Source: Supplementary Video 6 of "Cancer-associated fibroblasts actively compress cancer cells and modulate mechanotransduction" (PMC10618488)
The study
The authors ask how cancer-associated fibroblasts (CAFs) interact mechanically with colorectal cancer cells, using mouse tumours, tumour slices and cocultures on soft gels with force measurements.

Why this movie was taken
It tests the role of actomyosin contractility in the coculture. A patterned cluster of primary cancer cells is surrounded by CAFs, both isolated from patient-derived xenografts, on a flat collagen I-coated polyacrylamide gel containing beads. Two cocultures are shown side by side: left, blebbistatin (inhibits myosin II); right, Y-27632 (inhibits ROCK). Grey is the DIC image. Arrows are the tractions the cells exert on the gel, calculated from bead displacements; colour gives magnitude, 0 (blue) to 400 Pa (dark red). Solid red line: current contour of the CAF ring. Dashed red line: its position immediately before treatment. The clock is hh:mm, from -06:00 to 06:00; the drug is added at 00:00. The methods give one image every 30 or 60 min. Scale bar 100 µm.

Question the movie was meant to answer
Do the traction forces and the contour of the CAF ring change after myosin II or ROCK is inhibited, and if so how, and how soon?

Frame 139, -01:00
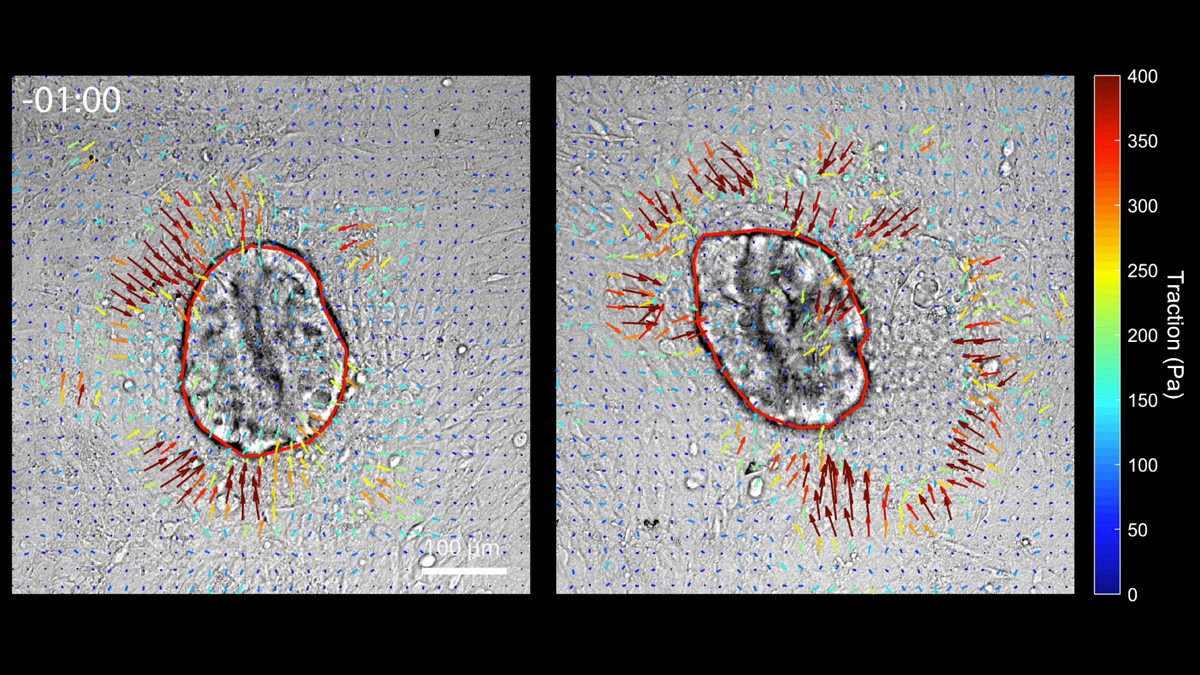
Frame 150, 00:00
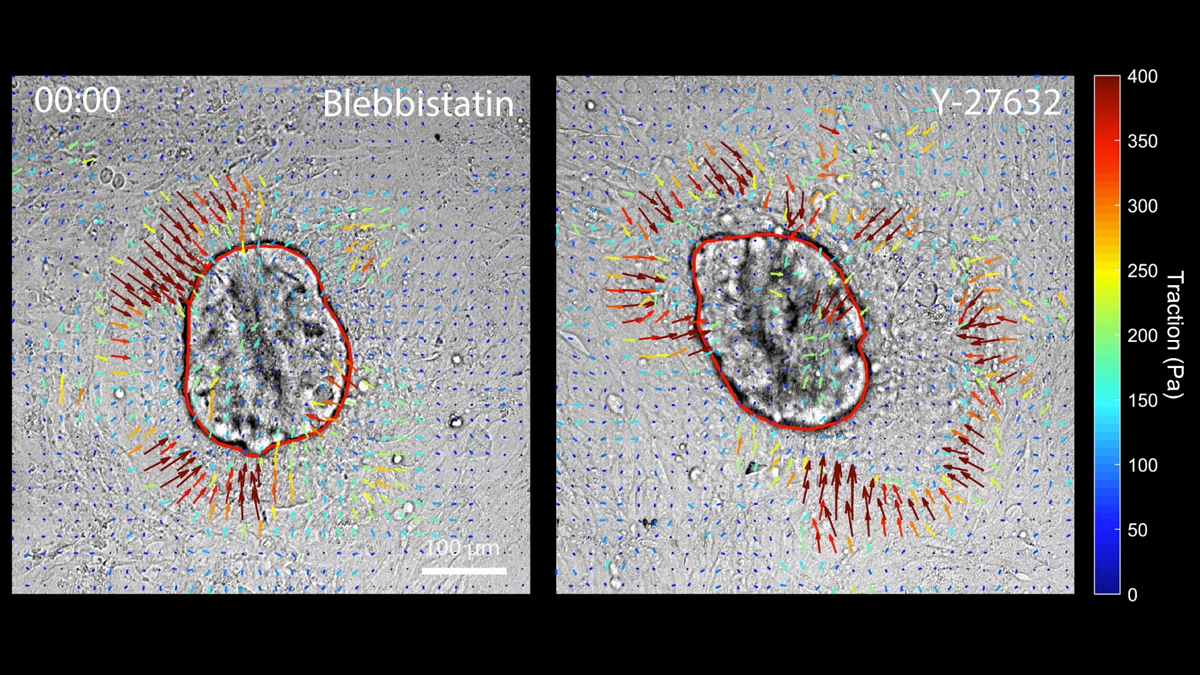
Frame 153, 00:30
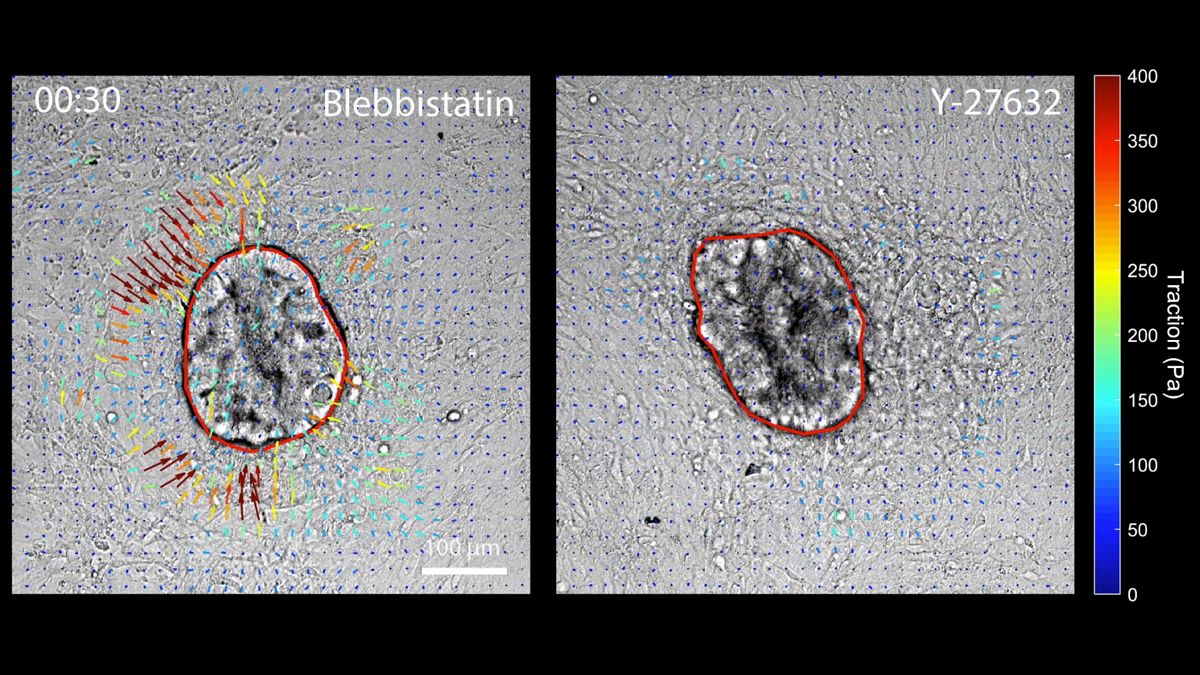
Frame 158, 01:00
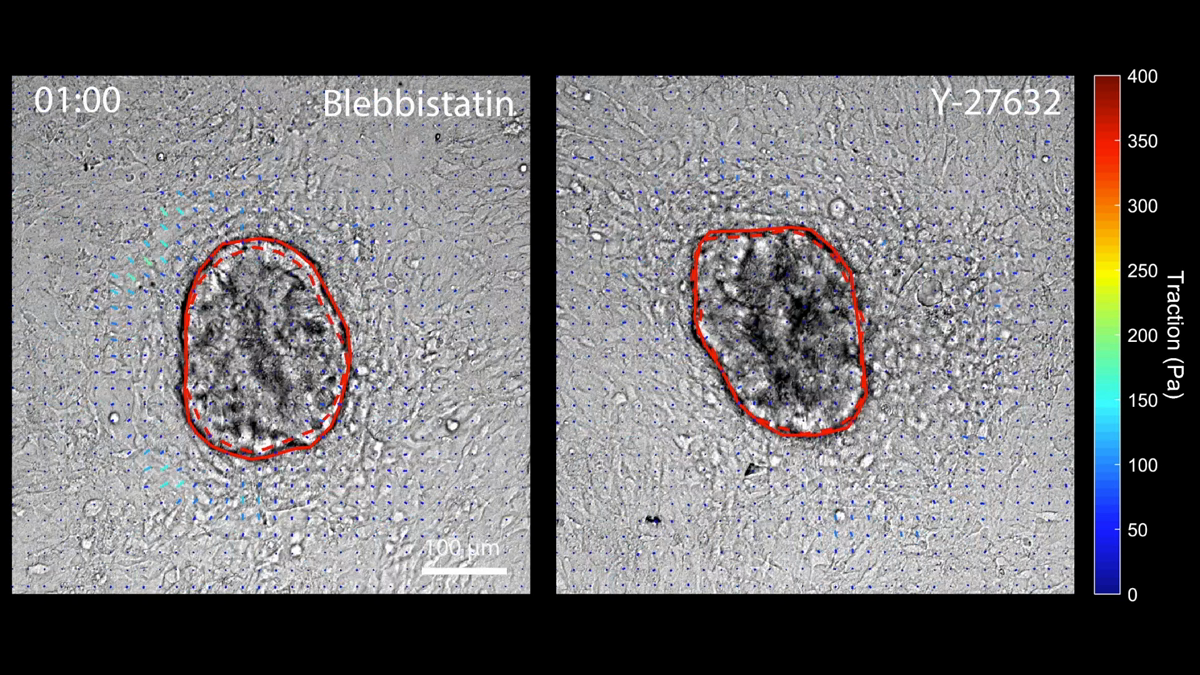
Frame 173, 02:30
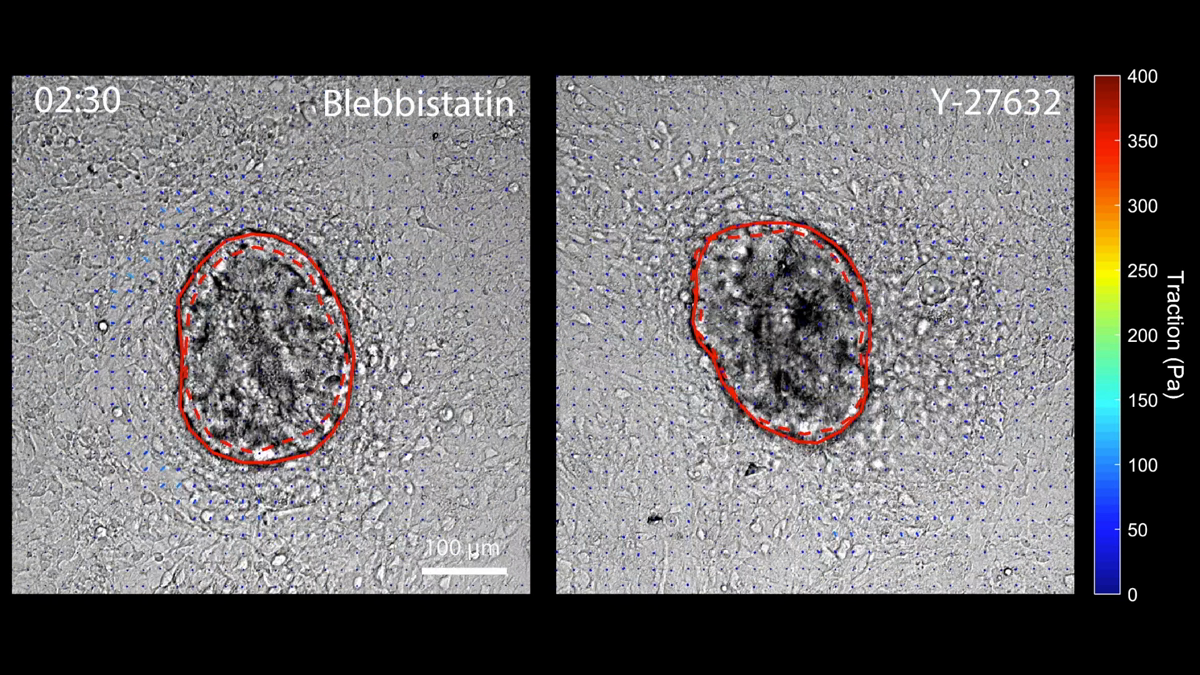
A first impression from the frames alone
The cluster interior changes its DIC relief before its outline opens, and its lengthwise fold fades. Before treatment the Y-27632 cluster shows bright lobes and a curved dark groove along its long axis. At 00:30, as traction collapses, the interior turns darker and more granular and the groove is less distinct, while the contour has barely moved. The blebbistatin cluster becomes more evenly granular at 01:00, with its own force loss. The first mechanical response may therefore be vertical: a squeezed, folded mound slumping or unfolding before it widens. The earlier notes followed only the outline. Loss of contractility within the cancer cells, or a focus change as the gel relaxes, could also alter the relief.

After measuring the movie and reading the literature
Cancer mound darkens as fibroblast grip is lost
In both of the two cocultures shown, the enclosed cancer mound darkens as the pulling forces vanish, but only one darkens mostly before it widens, and the images cannot tell flattening from an optical or focus change.

The decisive test, mound height through drug addition against a focal reference, cannot be made from this movie. What follows separates what is seen from what is inferred.

Fibroblasts form a contractile ring over a cancer-cell cluster and squeeze it into a bud. The first reader noticed that, after contractility is inhibited, the interior looks different before the outline opens, and suggested that the mound slumps or unfolds first.

The darkening is real in 2 of 2 cocultures. With Y-27632 the core drops from grey 118 to 98 in the 30-min step in which traction collapses; relative to far background the drop is 13 levels, and a scale-free index jumps 0.23 against baseline steps of at most 0.06. It is then nearly complete, while outline area has risen 2.7% of an eventual 26%. Texture motion is already outward, within error. So interior appearance leads bulk widening in 1 of 2 cocultures. With blebbistatin a smaller change precedes widening, but the main step falls at 01:00 together with traction loss, a larger outline and about 3.5 px of outward texture motion.

Two parts fail. The fold does not fade at 00:30: with Y-27632 its contrast is 31.9 before and after and the groove stays recognisable; with blebbistatin contrast first rises, then declines along with widening. Nor does the Y-27632 interior gain more fine texture than the background. In the reader's favour, the internal pattern rearranges more than baseline at 00:30 in both (correlation 0.89 and 0.83).

A vertical slump is untested. DIC grey level is not height. In two other movies interior DIC texture increases as a bud forms and stays flat where fibronectin knockdown prevents budding; after Y-27632 it does not fall in the first step. Texture outside the cluster changes in the same frames, and debris changes appearance, suggesting possible refocus or tilt; yet similar speck changes before drug brought no darkening, so focus alone is doubtful. The likeliest reading is a culture-wide change in cell shape and optics, mixed with display shift, some focus change and the start of lateral release (inference).

The paper already states that both drugs cause ring relaxation, traction loss and bud flattening, citing this movie, and plots traction and ring area, not height (Fig. 1h,i; Supplementary Fig. 6d,e). I found no time order there or in the searches. Actomyosin inhibition relaxing an early fold is known in Drosophila. What is left is a possible fast internal phase, seen in one coculture at 30-min sampling, of unknown cause.

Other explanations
1. Mound slumps or unfolds vertically before widening (the reader's idea), about 20% as main cause of the first-frame change. For: in Y-27632 most core darkening precedes most area gain; in both cocultures the internal pattern changes more than baseline at 00:30; the paper says the bud flattens. Against: no height data; groove contrast kept at 00:30 in Y-27632 and raised in blebbistatin; interior SD, which rises with budding in Videos 5 and 11, does not fall in Y-27632 (52.7 to 53.4); in blebbistatin the main step coincides with widening.
2. Focus change alone, about 15%. For: debris changes. Against: earlier speck changes without darkening; timing follows force loss. The deciding refocus series does not exist.
3. Arrow removal or sampling artefact: rejected by common-pixel measurement.
4. Display scaling alone: rejected; the scale-free index jumps +0.23 against <=0.06 baseline steps.
5. Contractility loss in the cancer cells themselves: inside the best explanation; cannot be separated because both cell types receive the drug.

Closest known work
Nearest: PMC10618488 (source, passages opened): same cocultures and drugs, states bud flattening and ring relaxation. Left as new: only the time order of interior change versus widening, seen in 1 of 2 cocultures, with unknown cause.
PMC8896829 (passages opened): optogenetic actomyosin inhibition in Drosophila mesoderm; early apical indentation quickly disappears, whereas invagination proceeds after a transition. Same: acute inhibition can relax a tissue fold. Differs: embryo, cross-sections, self-folding tissue.
PMC9577410 (passages opened): myosin/ROCK inhibition alters epithelial stiffness and desmosome turnover; no compressed mound or flattening sequence in the passages read.
PMC12187822 (search result only, not opened): osmotic compression relaxes contractile microtissues, including colon CAFs; different perturbation.

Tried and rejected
Contour by red threshold failed first; two later area tracks followed the dashed line in blebbistatin, so only a check is used for that area. Y-27632 areas agree between checks except where arrows merged at -06:00 in a check. Raw means with time-varying arrow masks were replaced by common-pixel means; the full low-pass and ring series remain on varying masks, checked for fold contrast by the shared-pixel SD ratio in a check. Displacement analysis first returned no output and was redone; it detects the blebbistatin expansion at 01:00, so it can see motion. Ring and far displacements matched poorly and are not used; drift correction therefore rests on weak far-field matches. The DIC check in Videos 5 and 11 uses fixed boxes, some with traction arrows or debris nearby, and is a coarse calibration, not height. Not possible here: confocal height, refocus series, vehicle control.

